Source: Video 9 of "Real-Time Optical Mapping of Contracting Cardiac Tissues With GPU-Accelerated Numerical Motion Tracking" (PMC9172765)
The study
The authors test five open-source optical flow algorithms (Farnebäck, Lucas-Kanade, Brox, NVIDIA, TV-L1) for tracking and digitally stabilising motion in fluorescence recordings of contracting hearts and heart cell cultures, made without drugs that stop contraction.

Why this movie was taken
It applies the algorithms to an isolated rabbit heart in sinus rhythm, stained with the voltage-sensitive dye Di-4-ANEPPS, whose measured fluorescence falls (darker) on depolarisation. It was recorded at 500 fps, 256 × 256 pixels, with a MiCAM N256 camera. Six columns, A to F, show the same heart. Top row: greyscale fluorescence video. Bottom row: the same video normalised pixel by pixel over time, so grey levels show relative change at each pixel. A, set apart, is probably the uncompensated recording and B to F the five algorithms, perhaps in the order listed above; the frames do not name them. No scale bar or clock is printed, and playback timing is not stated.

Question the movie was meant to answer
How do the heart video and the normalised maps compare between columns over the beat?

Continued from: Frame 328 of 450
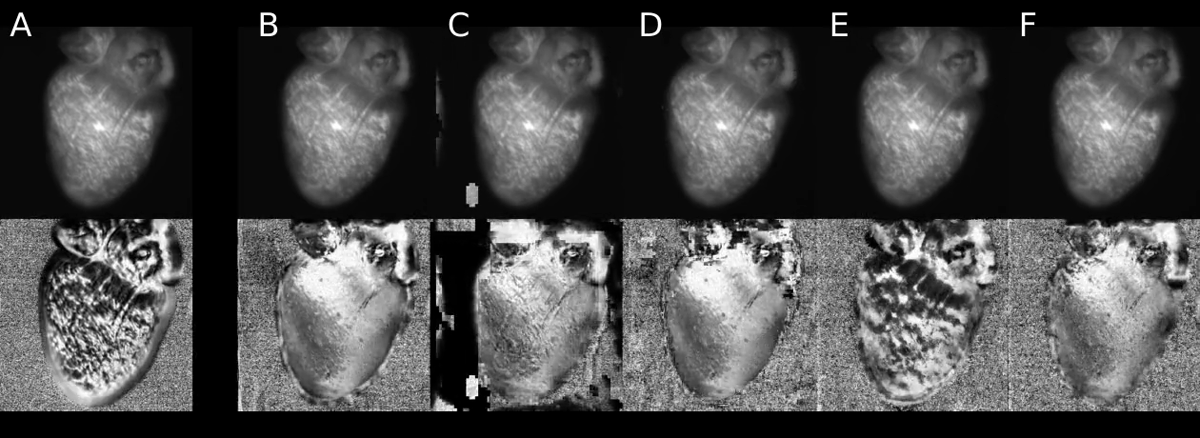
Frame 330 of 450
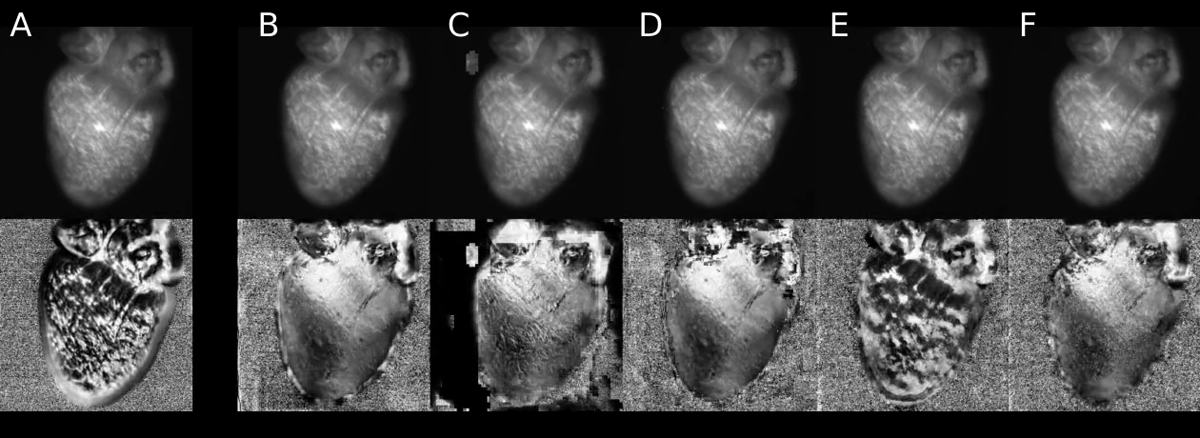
The ventricles now begin to depolarise, so the atrial darkening in the last note was probably a conducted beat released through the AV node. In B and D, a patch of lower-middle wall on the side opposite the groove darkens first; one frame later the dimming covers the lower wall and reaches the lower flank beyond the groove. F shows the same broad spread and C a coarser version, while the base stays light, as in both earlier beats.

The patch is probably where activation first breaks through to the surface from the Purkinje network, with sodium current then spreading through gap junctions and from other junctions firing nearly together. It was slightly dim beforehand, so residual shading may exaggerate its lead.

A keeps almost the same texture and rim, so the muscle has hardly moved. That separates this abrupt dimming from the slow diastolic fade. E still hides it.

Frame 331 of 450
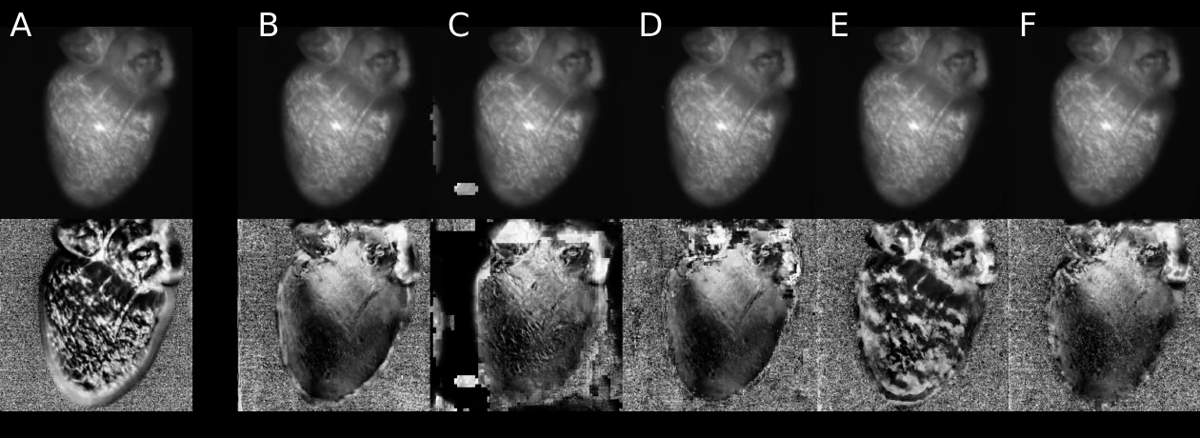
The ventricles are now depolarising on both sides of the groove almost at once. In one frame, the patch opposite the groove deepens to near black in B and D, and the lower flank beyond the groove darkens nearly as much. The two dark areas join toward the apex, leaving a lighter wedge of muscle that narrows down the groove. F and, more coarsely, C agree.

The two sides pass the midpoint of their dimming within about a fifth of a frame of each other, and the wedge follows by only about half a frame. Each ventricle may therefore have its own Purkinje breakthrough, with the two fronts converging on muscle over the septum as sodium current spreads through gap junctions. This is tentative, because the groove's vessel and fat may also weaken the signal there.

A separate patch high on the opposite free wall also darkens now, ahead of the neighbouring basal muscle, so activation does not simply climb from the apex; it is probably another breakthrough. The central base falls only from light to mid-grey, so it may be starting its upstroke, again last.

A's texture and rim stay almost fixed, so contraction has not visibly begun. E still hides the front.

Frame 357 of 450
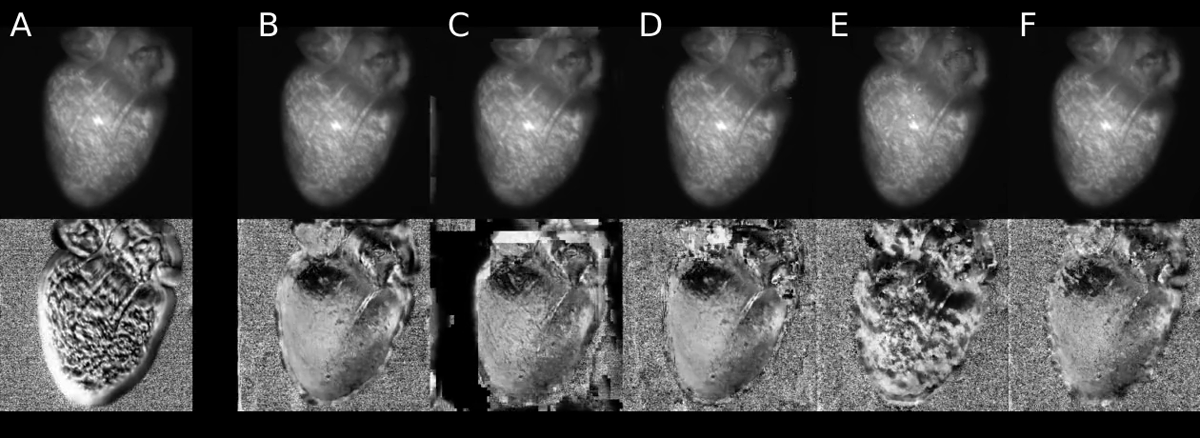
The ventricles complete their upstroke, then enter the plateau and contract. Four frames on, B and D are almost black up to the base while A's texture changes little, so the central base is again excited last, before much movement. The wall opposite the groove lightens first, then the apex and flank beyond the groove, probably as sodium channels inactivate and myocytes drop from peak to plateau.

About 15 frames after the upstroke, the darkness spreads from the basal margin beside the groove into the atria, and within three frames reaches the inner half of the opposite appendage, then fades. This repeats the low-starting extra step of the second beat, at nearly the same delay after the ventricles and about 33 frames after the preceding sinus step. A second extra atrial depolarisation is likely, perhaps ectopic or an echo from the AV junction; ventricular pull on the atria is less likely, since the first beat lacked it.

As calcium-driven crossbridge force develops, A's texture rearranges and its apical and free-wall rim brightens. Meanwhile the basal darkness shrinks to a compact patch beneath the atria, in C and F too. This resembles the first beat, whereas in the second the rim was still dark at this stage, the base cleared quickly and the flank stayed dark longest. So the base does not always recover last: the patch seems to track the mechanical pattern. Fuller filling after the longer pause may strengthen contraction and alter basal lighting, although action potential duration could also differ. E remains unreadable.

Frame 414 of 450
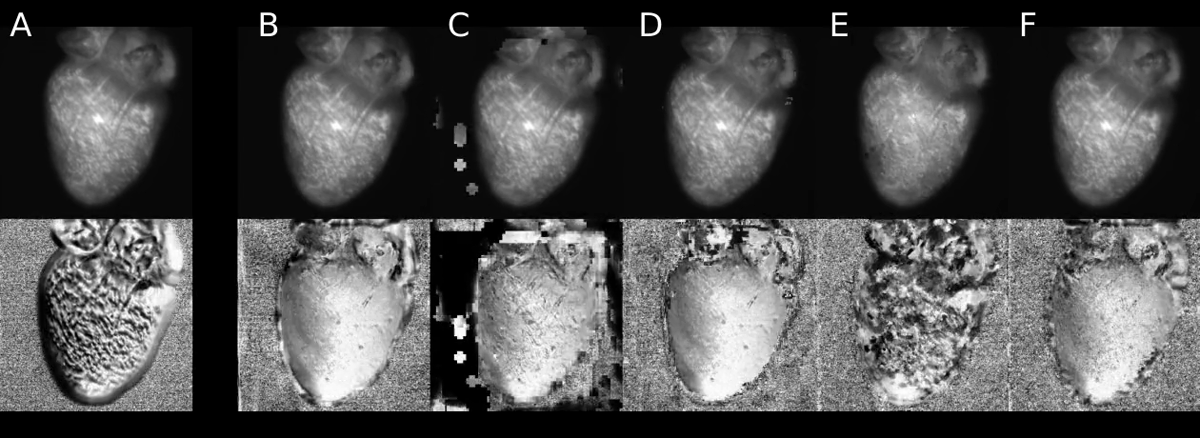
The ventricles finish repolarising and relax into diastole. In B and D, with F and C agreeing more coarsely, the wall opposite the groove and the apex lighten first, probably as potassium currents return their myocytes to rest. The basal patch persists after A's bright rim has faded, then clears as A's texture shifts sharply. Lasting beyond the rim change fits late basal recovery, but clearing during relaxation, as calcium is pumped away and crossbridges detach, keeps the mechanical explanation open.

The flank beyond the groove, already partly light, then darkens again, concentrating at its free edge before clearing. Darkness returning without an activation sweep suggests turning and shading, as after the first beat, so the second beat's late flank recovery may have been partly mechanical too.

Finally, the opposite free wall dims gradually while the apex and flank brighten, repeating the earlier diastolic pattern and probably reflecting refilling. No ventricular upstroke has followed the extra atrial step seen early in contraction, so that impulse was probably blocked at the AV node, as in the second beat. The appendages change shade again as the heart relaxes, but without an abrupt step. E stays mottled.

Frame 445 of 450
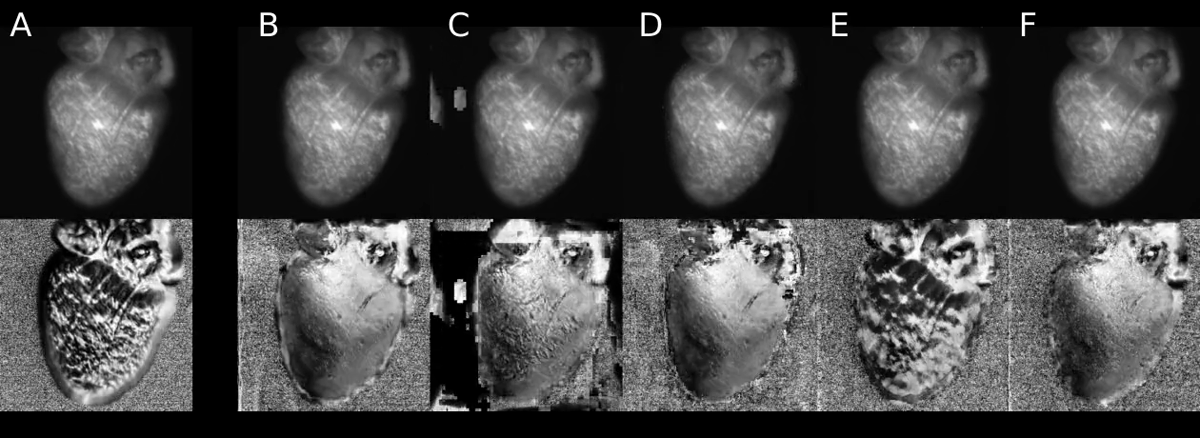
The heart passes through late diastole, the atria fire, and by the end the ventricles begin a fourth beat. In B and D, and more faintly in F, the wall opposite the groove first darkens gradually while the apex and far flank stay bright, then partly lightens again, repeating the filling-related shading of earlier pauses.

An abrupt dark step then starts between the appendages and crosses into the one opposite the groove within about three frames, in the same way as before all three earlier beats. The other appendage darkens later and more slowly, probably with atrial contraction. About 17 frames after the step, the lower wall and flank beyond the groove dim together while the base stays light, in C too. That wait has been 16-17 frames before every ventricular beat, as expected if one conducted impulse crosses the AV node each time. A's ventricular texture changes little during this last step, so Purkinje-driven sodium entry is likelier than displacement.

If playback is uniform, ventricular onsets are about 92, 133 and 115 frames apart. The short interval had no extra atrial step within it, whereas both longer ones did. The second beat may therefore have arrived at the ordinary sinus interval, the later ones being delayed by extra atrial beats that were not conducted but reset the sinus node. With so few beats this is a guess. E still shows banded tracking error.

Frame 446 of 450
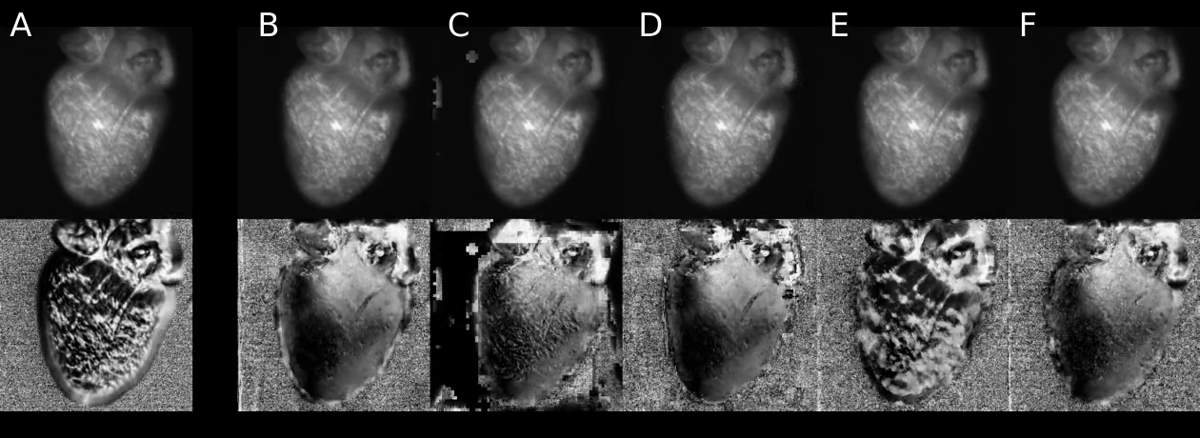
The ventricles are now clearly in the upstroke of a fourth beat, confirming the last note's onset. In one frame, the wall opposite the groove falls from mid-grey to nearly black in B and D, and less deeply in F and C, with the darkness reaching up the free wall. The flank just below the groove's vessel dims too, while the base loses only a little brightness and again lags. So large a step, with A's texture and rim almost unchanged, is best explained by sodium entry through many Purkinje-muscle junctions at nearly the same time, before crossbridge force develops.

The lower margin of the flank, toward the apex, stays greyer than the muscle around it, as it did in the second beat. It had been brightened during filling, and the flank's own dimming begins with that of the opposite wall, to within about half a frame. Leftover lighting is therefore a likelier reason for the grey margin than a true activation delay. E still hides the upstroke.

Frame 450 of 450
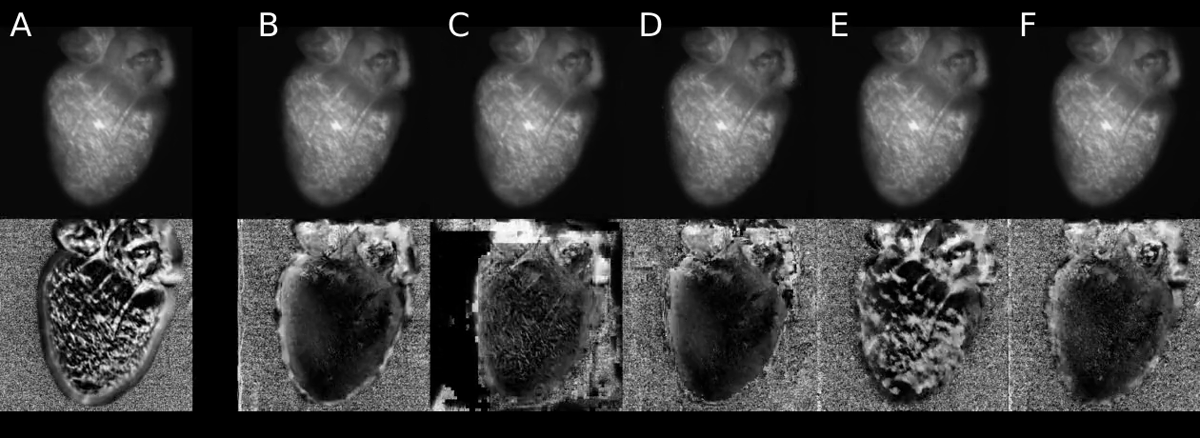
The ventricles complete activation of the fourth beat, with the central base last for the fourth time. In B and D, and more coarsely in F and C, the darkness climbs from the lower wall over four frames, until only a thin, greyer strip beneath the atria remains. The flank's lower margin darkens further too, more slowly than its first fast step; this is probably fading edge light added to the depolarisation. Sodium current passing through gap junctions from Purkinje-excited muscle probably carries the final spread to the base.

By the end the free wall opposite the groove is already slightly greyer in B and D, probably starting its fall from peak to plateau as sodium channels inactivate.

A's texture stays largely in place while its rim turns greyer. That may be the voltage signal showing where there is little texture, or the first slight movement. Contraction is not yet clear when the movie ends. From the first dimming, the whole visible wall was excited in about five frames. At one camera exposure per frame that is about 10 ms, but the file may skip exposures, which would lengthen it. E still hides the front.

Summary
In this isolated rabbit heart, atrial excitation passes through the AV node and Purkinje network to the ventricles. Sodium current depolarises the myocytes, dimming the dye. Calcium then drives contraction, and potassium currents restore rest.

The movie opens late in one beat. Four ventricular activations follow, starting near frames 104, 197, 330 and 445. Each darkens the lower wall on both sides of the groove first and reaches the central base two to three frames later, before that beat's contraction shows clearly in A. An abrupt atrial darkening, starting on the roof between the appendages, precedes each one by 16-17 frames (near 88, 181, 313 and 428), fitting AV delay. Three further abrupt atrial darkenings, near frames 7, 212 and 346, are followed by no ventricular beat.

After the first three activations, the wall opposite the groove lightens first, probably falling from peak to plateau, while contraction rearranges A's texture. Repolarisation and relaxation follow by about frames 181, 271 and 414. Slow diastolic dimming of that wall probably reflects refilling and changed lighting. The fourth activation is nearly complete at frame 450, before clear contraction.

At one camera exposure per frame (2 ms), ventricular onsets are about 184, 266 and 230 ms apart and the atrial-to-ventricular wait is about 34 ms. That wait seems short: in rabbit hearts paced from the atrium, the left ventricular surface was first activated after about 100 ms (PMC4070392), although part of that is atrial conduction. Playback timing is unstated and the file may skip exposures, so frame counts are safer than milliseconds.

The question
The movie answers partly. The greyscale hearts look nearly alike; normalisation reveals the differences. A shows displaced texture and rims that hide the voltage sequence. B and D show activation most smoothly, F agrees with more grain, and C is coarser with errors outside the heart. E keeps A's kind of mottling or bands throughout.

Frames 104-106, 329-331 and 445-450 show the upstroke best, with little motion; at 195-198 the heart is still drifting. Frame 181 shows the nearly uniform light ventricular wall. Frames 271-328 show the limit: tracking leaves slow lighting changes as dark as an upstroke, so recovery timing is insecure. The letters are not matched to algorithms here. In the paper's labelled companion (Video 8) the NVIDIA panel has the same blocks outside the tissue as C, so C is probably NVIDIA and the columns need not follow the listed order. No motion-arrested recording shows which map is most accurate.

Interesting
First, the atria may fire extra beats that do not reach the ventricles. The steps near 212 and 346 start low, beside the groove, about 32 frames after a sinus step, and are absent at that phase of the first beat. The two long ventricular intervals contain them and the short one does not, so the long intervals may be pauses after blocked atrial beats rather than the second beat being premature. AV nodal tissue is refractory longer than atrial muscle in rabbits (PMC4224508), which would permit such block. I am confident of the abrupt darkenings, moderately that they are electrical, and less of their origin: ectopic focus, echo or ventricular pull. An ECG with atrial electrograms would test this.

Second, in every beat both sides of the groove pass half-depolarisation within about half a frame, and a light wedge along the groove follows. Separate Purkinje breakthroughs may converge over the septum. Confidence is low to moderate, because fat, vessel or shading could weaken the signal there. Faster panoramic mapping, with and without blebbistatin, could tell.

Third, recovery and contraction differed between beats. A basal patch persisted after beats one and three, but the flank stayed dark longest after beat two (frame 229), when the wall moved only about two-thirds as far. That beat followed the shortest interval, so less filling or less calcium release may have weakened it and changed the shading; action potential duration may also depend on the preceding interval. I am confident of the pattern but not its cause. Paced premature beats with ratiometric dye imaging and microelectrodes would separate these.

